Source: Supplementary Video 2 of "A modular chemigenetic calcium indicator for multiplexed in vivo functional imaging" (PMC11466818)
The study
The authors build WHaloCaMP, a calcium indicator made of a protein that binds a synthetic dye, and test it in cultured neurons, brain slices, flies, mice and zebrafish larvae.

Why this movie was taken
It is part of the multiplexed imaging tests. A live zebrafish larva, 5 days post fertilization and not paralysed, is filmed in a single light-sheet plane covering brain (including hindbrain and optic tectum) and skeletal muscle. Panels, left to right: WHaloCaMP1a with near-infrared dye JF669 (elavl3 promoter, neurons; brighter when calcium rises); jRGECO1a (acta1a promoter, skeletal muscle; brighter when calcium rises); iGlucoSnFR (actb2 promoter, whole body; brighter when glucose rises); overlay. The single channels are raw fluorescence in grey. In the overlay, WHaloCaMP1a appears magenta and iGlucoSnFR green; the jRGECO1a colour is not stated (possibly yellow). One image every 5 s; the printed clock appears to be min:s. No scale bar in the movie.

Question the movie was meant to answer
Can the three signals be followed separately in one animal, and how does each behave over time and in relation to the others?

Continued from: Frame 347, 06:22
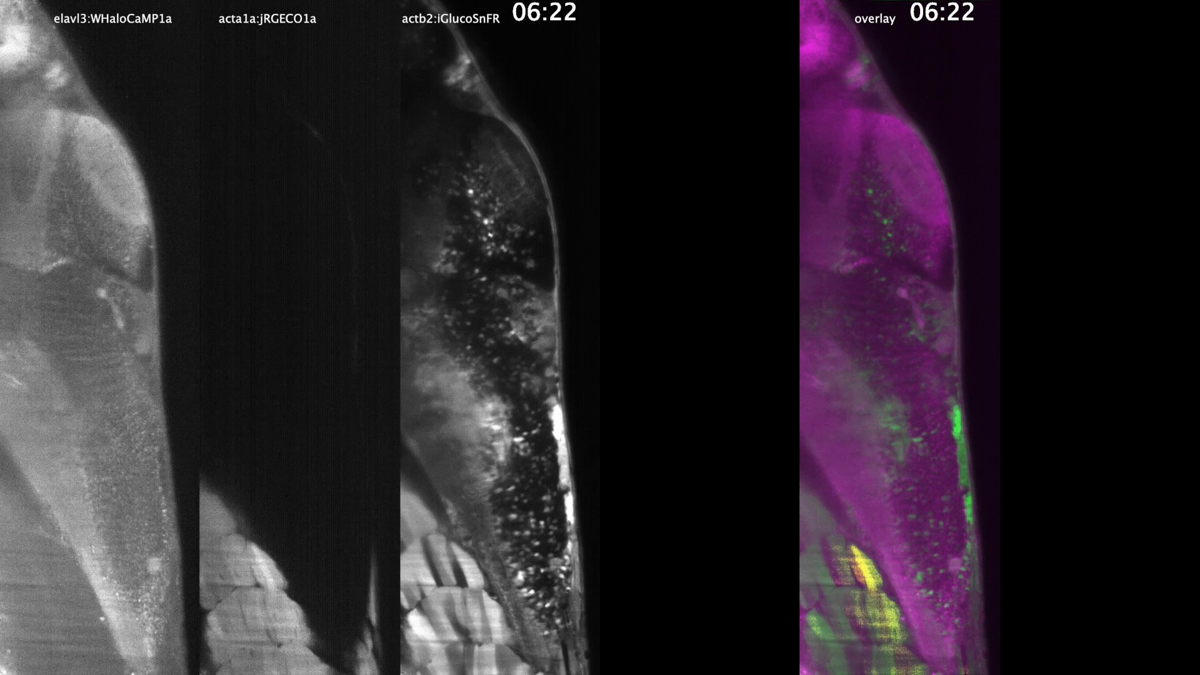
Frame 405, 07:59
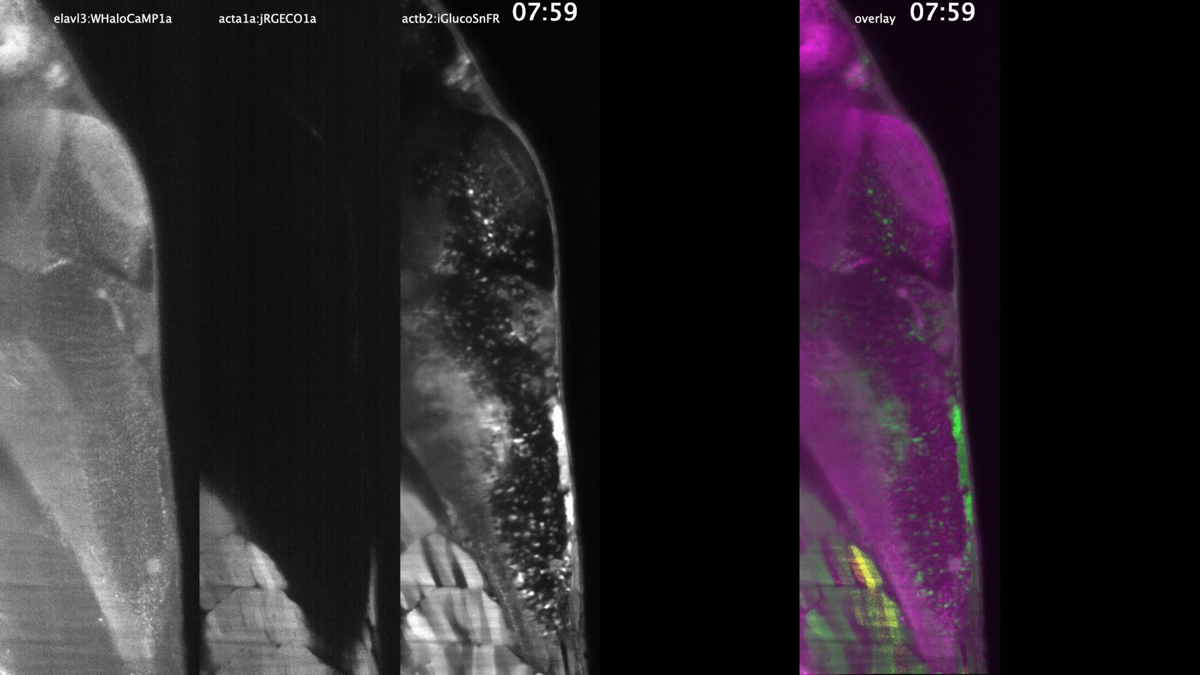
The larva rests for this whole minute and a half, with no motor effort: every image shows muscle fibres at baseline, with segments and septa in register with the hindbrain. The small jRGECO1a residue seen at 06:22 fades smoothly over about 25 s, which fits final calcium reuptake into the sarcoplasmic reticulum.

Neurons are not silent. The hindbrain returns to its earlier WHaloCaMP1a level within about 15 s of the last effort and stays there, but at 07:18 the tectal neuropil shows one of its largest local events so far: a compact spot at its front rises by about 20%, with a weaker patch extending deeper, and is gone by the next image. A smaller event in the same spot follows at 07:44. Muscle stays at rest and iGlucoSnFR in the same spots is unchanged, so these are local neuronal calcium events without a visible motor output, probably spontaneous or sensory.

iGlucoSnFR keeps its pattern. The small muscle excess left after the sixth effort declines by about 1% over a minute, while brain and skin signal continues to creep upward. A large delayed glucose response is therefore unlikely; a small transient one in muscle remains possible.

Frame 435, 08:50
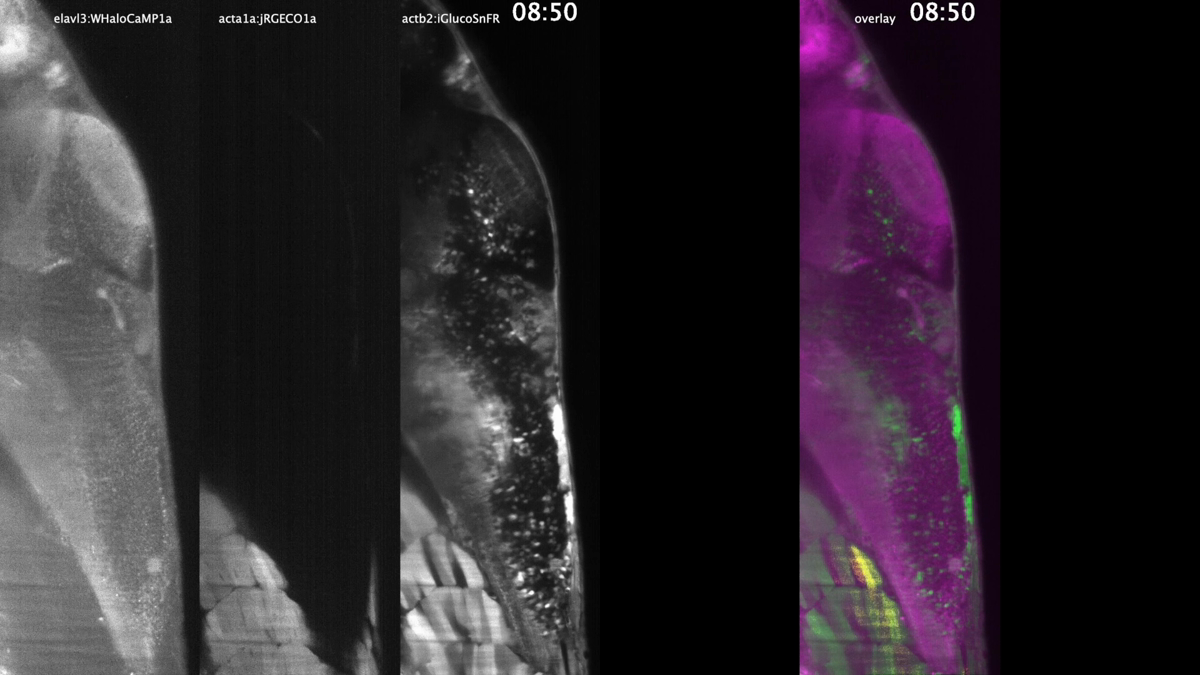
The larva makes a seventh, weaker motor effort early in this interval and then rests. At 08:04 jRGECO1a is raised by about 15% in every visible muscle segment and in the dorsal strip, 112 s after the previous effort; by 08:09 it is within 4% of rest, consistent with reuptake into the sarcoplasmic reticulum. The hindbrain is displaced lengthwise at 08:04 but stays sharp, so the trunk moved. From 08:14 to 08:50 muscle is quiet and in register.

Hindbrain neurons rise with the effort: after allowing for the shift, WHaloCaMP1a is about 8% up in the caudal hindbrain and about 5% in the neuropil ahead of it, and most of this is gone 5 s later. The neuronal rise is as large as after much stronger muscle signals, so one image every 5 s probably catches each effort at a different phase. Weak local spots also appear in the tectum at 08:24, with muscle at rest.

iGlucoSnFR keeps its pattern apart from the shift; muscle changes by less than 1%, and brain and skin keep their slow upward creep. The gaps between efforts now range from about 41 to 112 s, which fits irregular, probably spontaneous commands.

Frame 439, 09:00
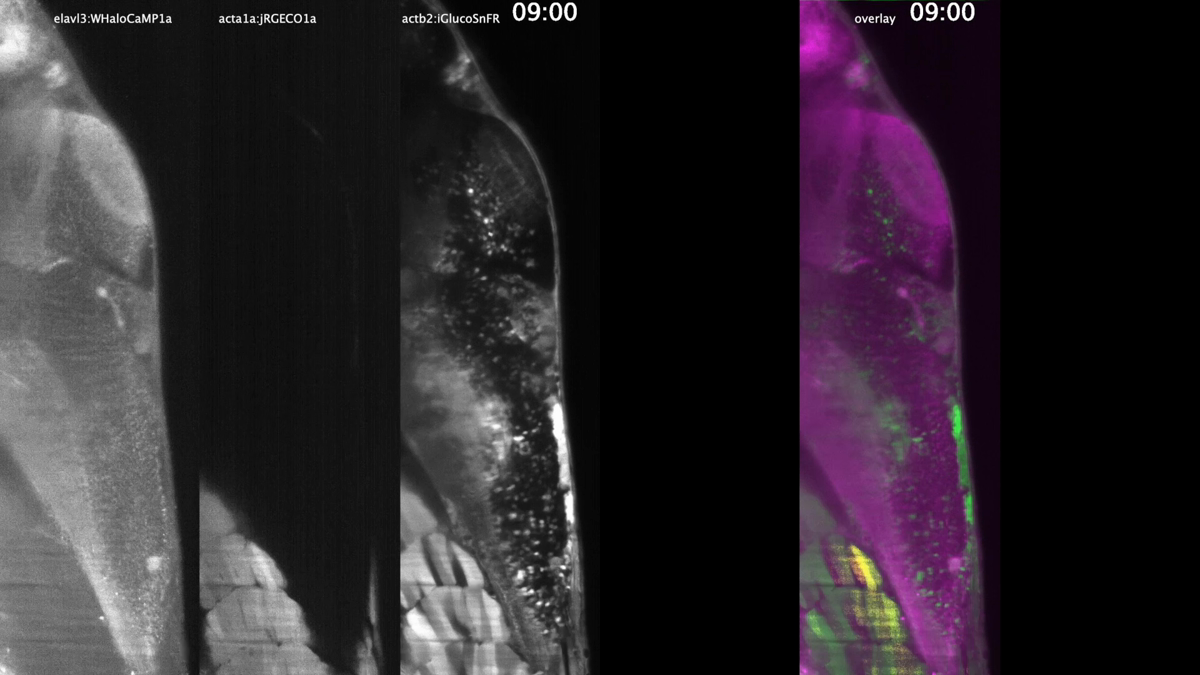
The larva makes an eighth motor effort, about 51 s after the seventh. At 08:55 jRGECO1a is raised about 22% across every visible muscle segment and more in the dorsal strip, while the hindbrain shifts lengthwise as the trunk moves. By 09:00 the tissue is almost back in place and muscle keeps about 6% of excess, consistent with calcium returning to the sarcoplasmic reticulum.

Hindbrain neurons give their strongest broad response so far. At 08:55, allowing for the shift, WHaloCaMP1a is about 13% up along the caudal hindbrain toward the spinal cord and about 8% in the neuropil ahead. At 09:00 this has mostly faded, but two compact sites now stand out: a patch in the dorsal caudal hindbrain near the skin, about 17% up, and a small spot behind the tectum, about 10% up. iGlucoSnFR in the same patch and spot does not rise, so a change of plane is an unlikely cause. These cells may carry sensory feedback from the movement, or follow the motor command; the order is unresolved because muscle and brain were probably not imaged at the same instant.

iGlucoSnFR regains its earlier pattern, with muscle about 1% higher and no evident rapid glucose change.

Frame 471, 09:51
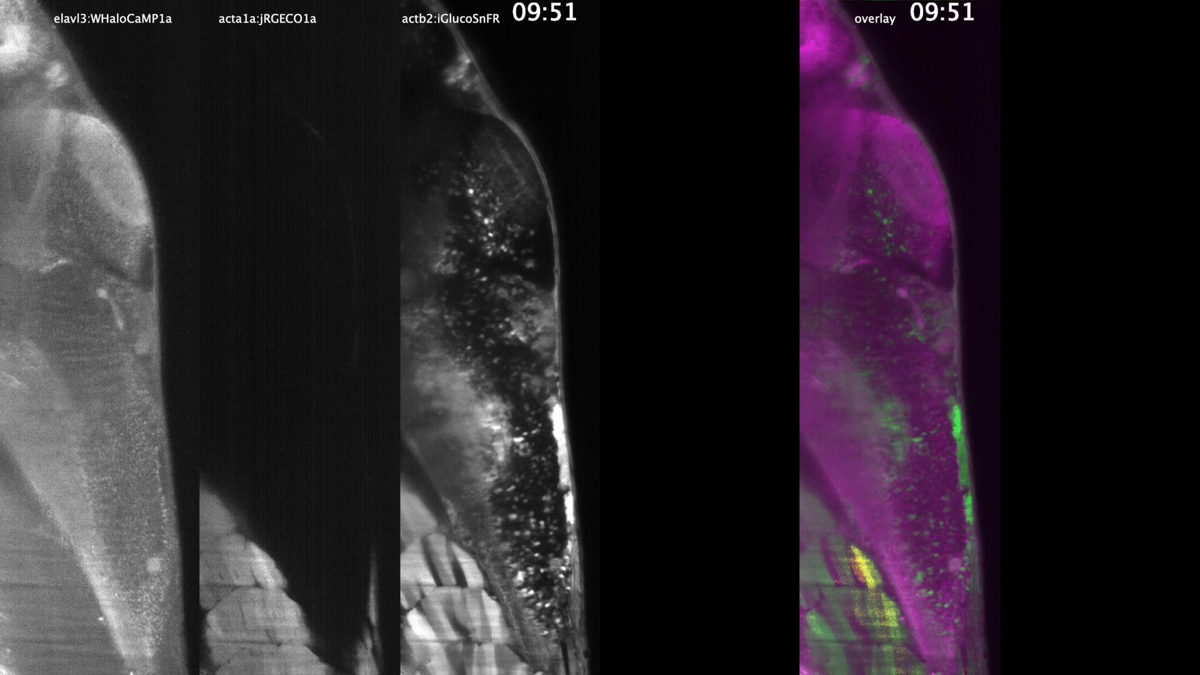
The larva rests again, and the neurons' local calcium response to the eighth effort fades quickly. The compact WHaloCaMP1a patch in the dorsal caudal hindbrain, about 17% up at 09:00, keeps about 5% at 09:05, 3% at 09:10 and almost nothing by 09:15. The spot behind the tectum follows the same course, and the broader caudal hindbrain signal is gone by about 09:10. Clearance over about 10 to 15 s fits pumps and exchangers removing calcium, with some lingering firing or slow indicator release possible. Whether these cells helped drive the movement or received feedback remains open.

Muscle jRGECO1a loses its residue over a similar 10 to 20 s and shows no new shared rise, so the two tissues recover together at this sampling.

The tectum acts separately: a patch of its neuropil rises about 9% at 09:10, and a spot at its front about 10% at 09:46, both with muscle at rest and no change in iGlucoSnFR there. These are probably spontaneous or sensory events. iGlucoSnFR keeps its pattern in muscle, brain and skin; the 1% muscle excess after the effort fades within about 40 s, too small to call a glucose response.

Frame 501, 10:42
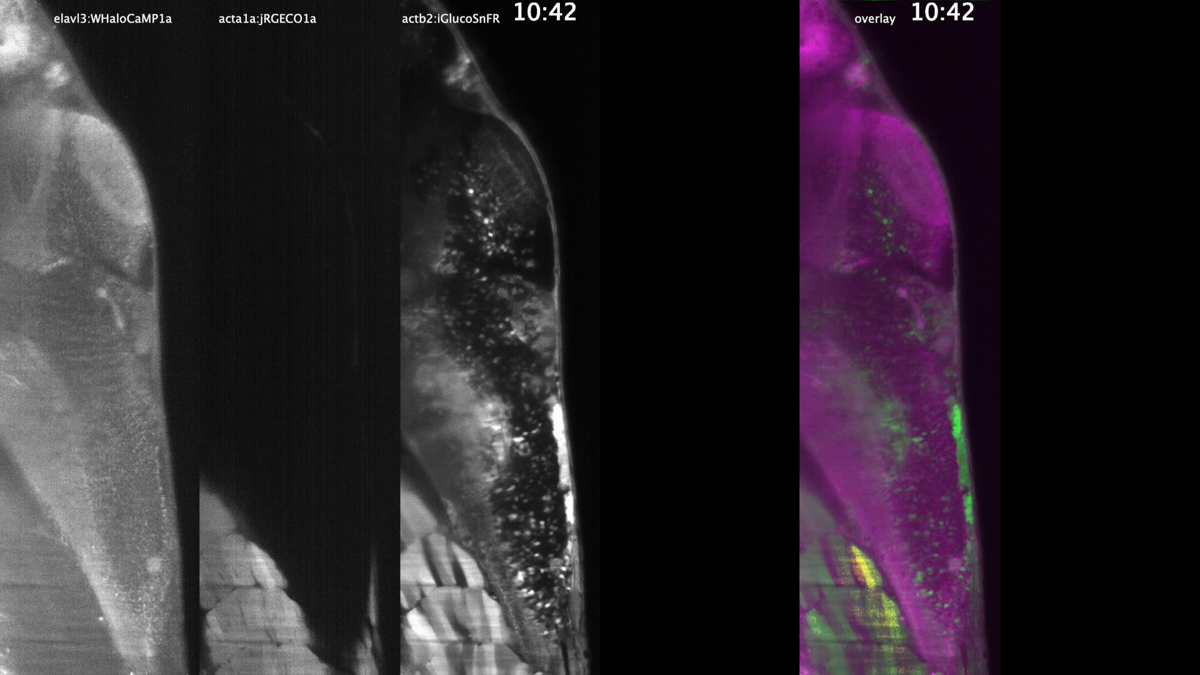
The larva makes a ninth motor effort at the start of this interval, about 61 s after the eighth, and then rests. At 09:56 jRGECO1a is up about 21% in every visible muscle segment and somewhat less in the dorsal strip; by 10:01 about 5% is left and by 10:12 muscle is near rest, consistent with calcium reuptake into the sarcoplasmic reticulum.

Hindbrain neurons rise with it: allowing for a small lengthwise shift, WHaloCaMP1a is about 11% up in the caudal hindbrain and about 6% in the neuropil ahead, and falls to about 1% within 5 s. The compact dorsal patch and the spot behind the tectum, bright after the eighth effort, hardly respond this time, so their activity does not follow every effort even when the broad hindbrain response is similar.

The tectum keeps its own schedule. The spot at the front of its neuropil brightens weakly at 10:17 and strongly, by about 17%, at 10:32, with muscle at rest and iGlucoSnFR unchanged there, which fits spontaneous or sensory activity.

iGlucoSnFR keeps its pattern; muscle is about 1.5% higher at 09:56 and fades over roughly 30 s, a change small enough to come from the shift of fibres.

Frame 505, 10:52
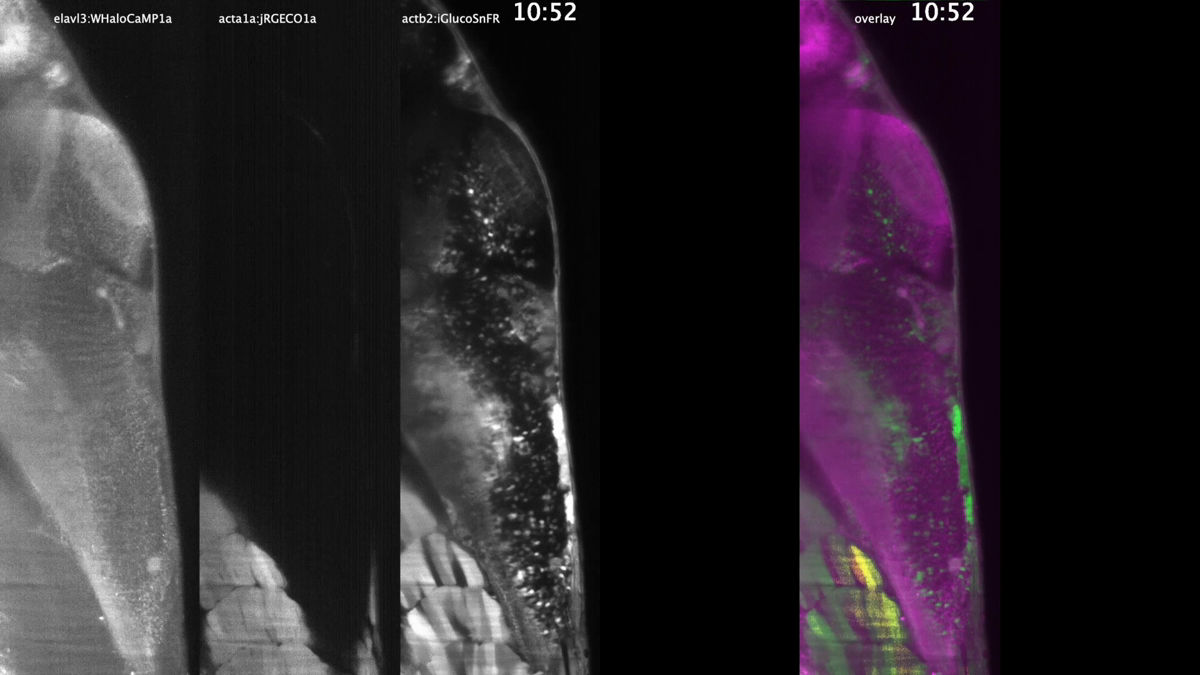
The larva makes a tenth motor effort, about 51 s after the ninth. By 10:47 jRGECO1a has risen about 35% across every visible muscle segment and in the dorsal strip, with fibres and septa sharp and in place, so calcium release explains the rise better than movement. By 10:52 only about 5% remains, consistent with reuptake into the sarcoplasmic reticulum.

Hindbrain neurons clearly rise with it. At 10:47 WHaloCaMP1a is about 8% up in the caudal hindbrain and about 5% in the neuropil ahead, strongest along the ventral edge, with a smaller rise in the medial midbrain. The tissue is sharp and iGlucoSnFR in the neuropil changes by about 1% or less, so this is motor-related neuronal calcium, probably descending and local motor circuits. In other larvae many hindbrain neurons are active in step with swimming (PMC6134141). The compact dorsal patch rises only 2 to 3%, so its cells are not strongly active with every effort. At 10:52 the spot at the front of the tectal neuropil brightens by about 10%, as muscle falls.

Muscle iGlucoSnFR changes by less than 0.5% as muscle calcium rises and falls, so the two remain separable, with no evident glucose change within 5 s.

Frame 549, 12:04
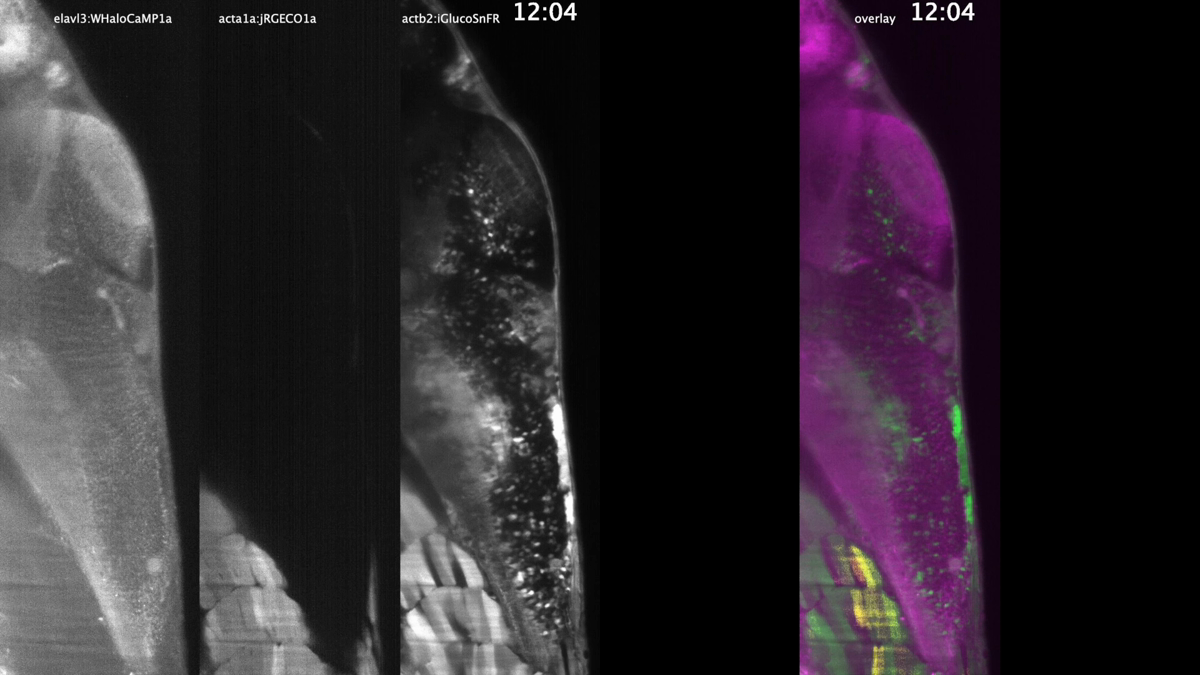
The larva rests from 10:52 until 11:59, then a few muscle fibres become active on their own. Up to 11:59 muscle stays at baseline and in register, after the last 5% of jRGECO1a excess cleared in about 15 s. At 12:04 jRGECO1a jumps by about 20 to 40% in narrow columns of fibres in the second and third visible segments, lined up across the septum, and slightly in the dorsal strip, while most neighbouring fibres stay at rest. Septa and fibres are in place, and neither the brain nor the iGlucoSnFR image of muscle has moved, so this is calcium release in selected fibres rather than a displacement. It probably reflects partial recruitment, with only some motor neurons reaching threshold, and may be the opening of a larger effort.

Neurons show no hindbrain WHaloCaMP1a rise at 12:04, so the command was too sparse to see or came after the brain image. Earlier, at 11:23, the front of the tectal neuropil brightened by about 9% with muscle at rest, another local event.

iGlucoSnFR keeps its pattern in muscle, brain and skin, including the newly active fibres, so muscle calcium and glucose signals remain separate and no glucose response to the tenth effort is evident after about 77 s.

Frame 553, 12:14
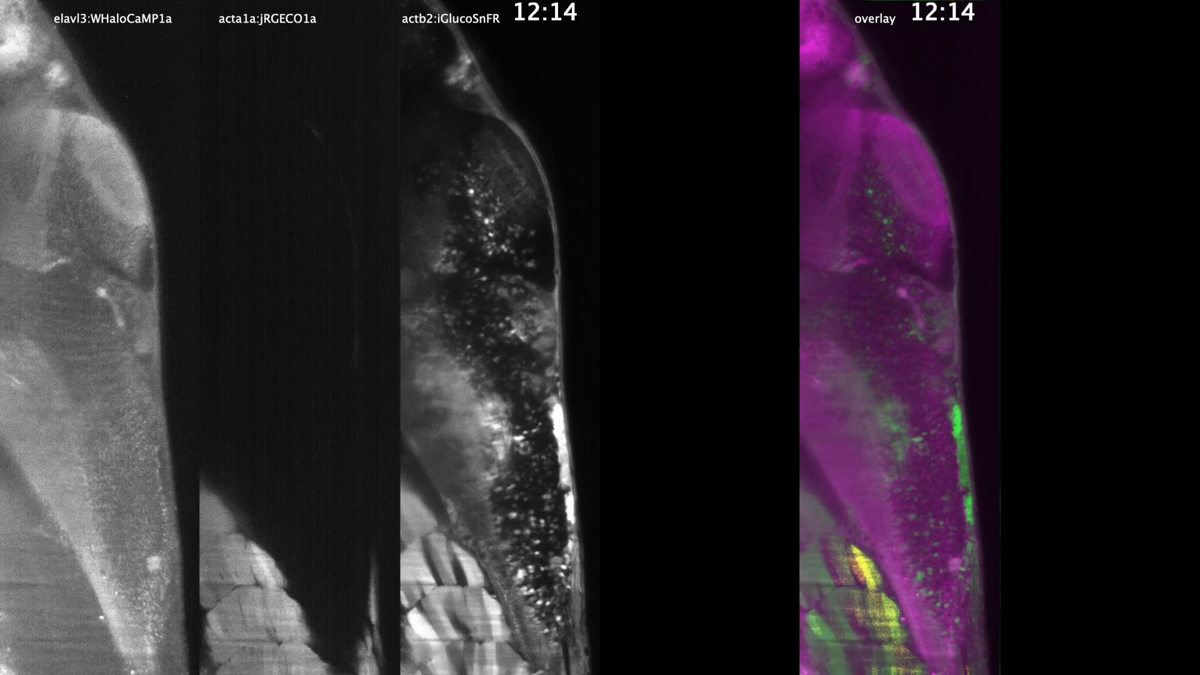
The larva now makes a clear, strong motor effort, its eleventh, about 82 s after the tenth. At 12:09 jRGECO1a is up about 44% in every visible muscle segment, in sharp tissue, so the release seen in a few fibres 5 s earlier has spread to all of them. Recruitment from a few fibres to the whole segment fits a growing motor drive. By 12:14 the large segments keep about 5% while the dorsal strip is still about 20% up, consistent with reuptake and perhaps a slightly later effort in dorsal fibres.

Hindbrain neurons rise broadly: at 12:09, allowing for a lengthwise shift, WHaloCaMP1a is about 9% up in the caudal hindbrain and about 5% in the neuropil ahead. At 12:14, as this fades, the compact patch in the dorsal caudal hindbrain and the spot behind the tectum are each about 11% up, repeating their response to the eighth effort. iGlucoSnFR in both sites does not rise, which argues against a change of plane and favours real calcium, perhaps sensory feedback or lingering firing.

iGlucoSnFR shows no evident change beyond the fibre shift; muscle is less than 1% higher.

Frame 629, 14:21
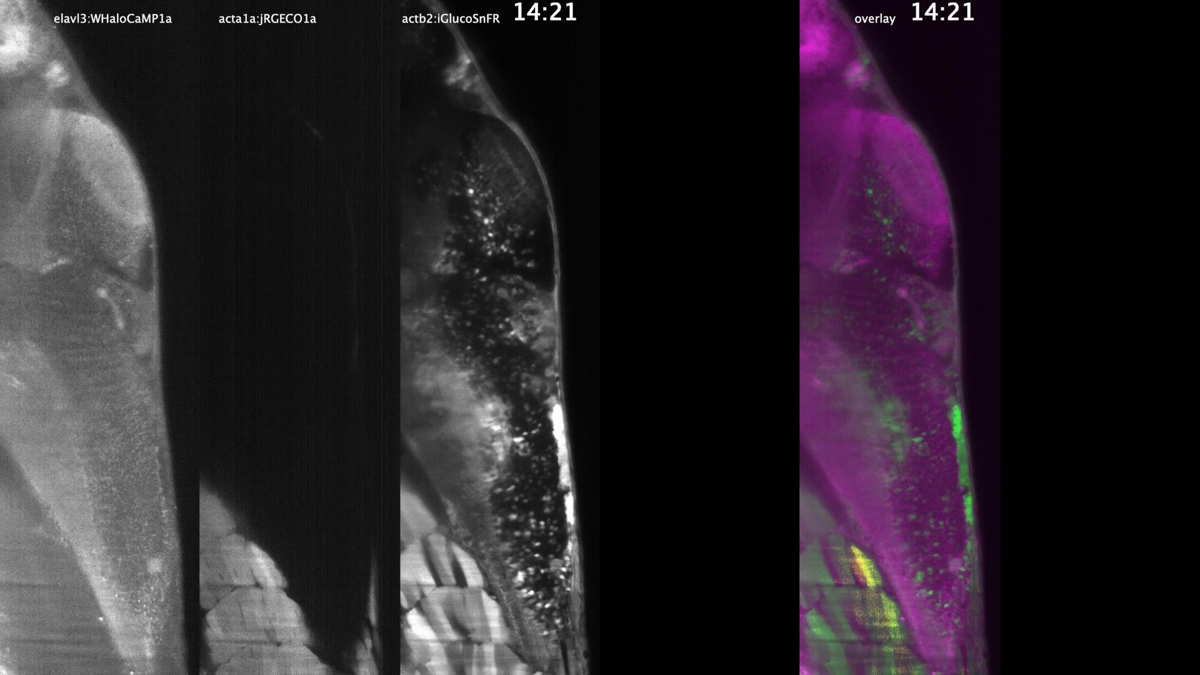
The larva rests for these two minutes, with every image showing muscle at or close to baseline, while its neurons' local response to the last effort fades, much as it did after the eighth. WHaloCaMP1a in the compact dorsal patch of the caudal hindbrain falls from about 11% up at 12:14 to about 5% at 12:19 and is close to its earlier level by 12:24 to 12:29. The spot behind the tectum follows the same course, and the caudal hindbrain shows a small second rise of about 3% at 12:19 before it settles. Recovery within about 10 to 15 s, in the same places as before, strengthens the case for real calcium following some efforts; brief further firing, calcium clearance and indicator release can all contribute.

Muscle loses its jRGECO1a residue within about 15 s. The tectum continues separately, with local neuropil events of about 7% at 12:34 and 11% at 13:46, both with muscle at rest.

iGlucoSnFR keeps its pattern in muscle, brain and skin about 130 s after the effort. Its muscle signal drifts back by about 1%, again giving no evident glucose response that small fibre shifts could not explain.

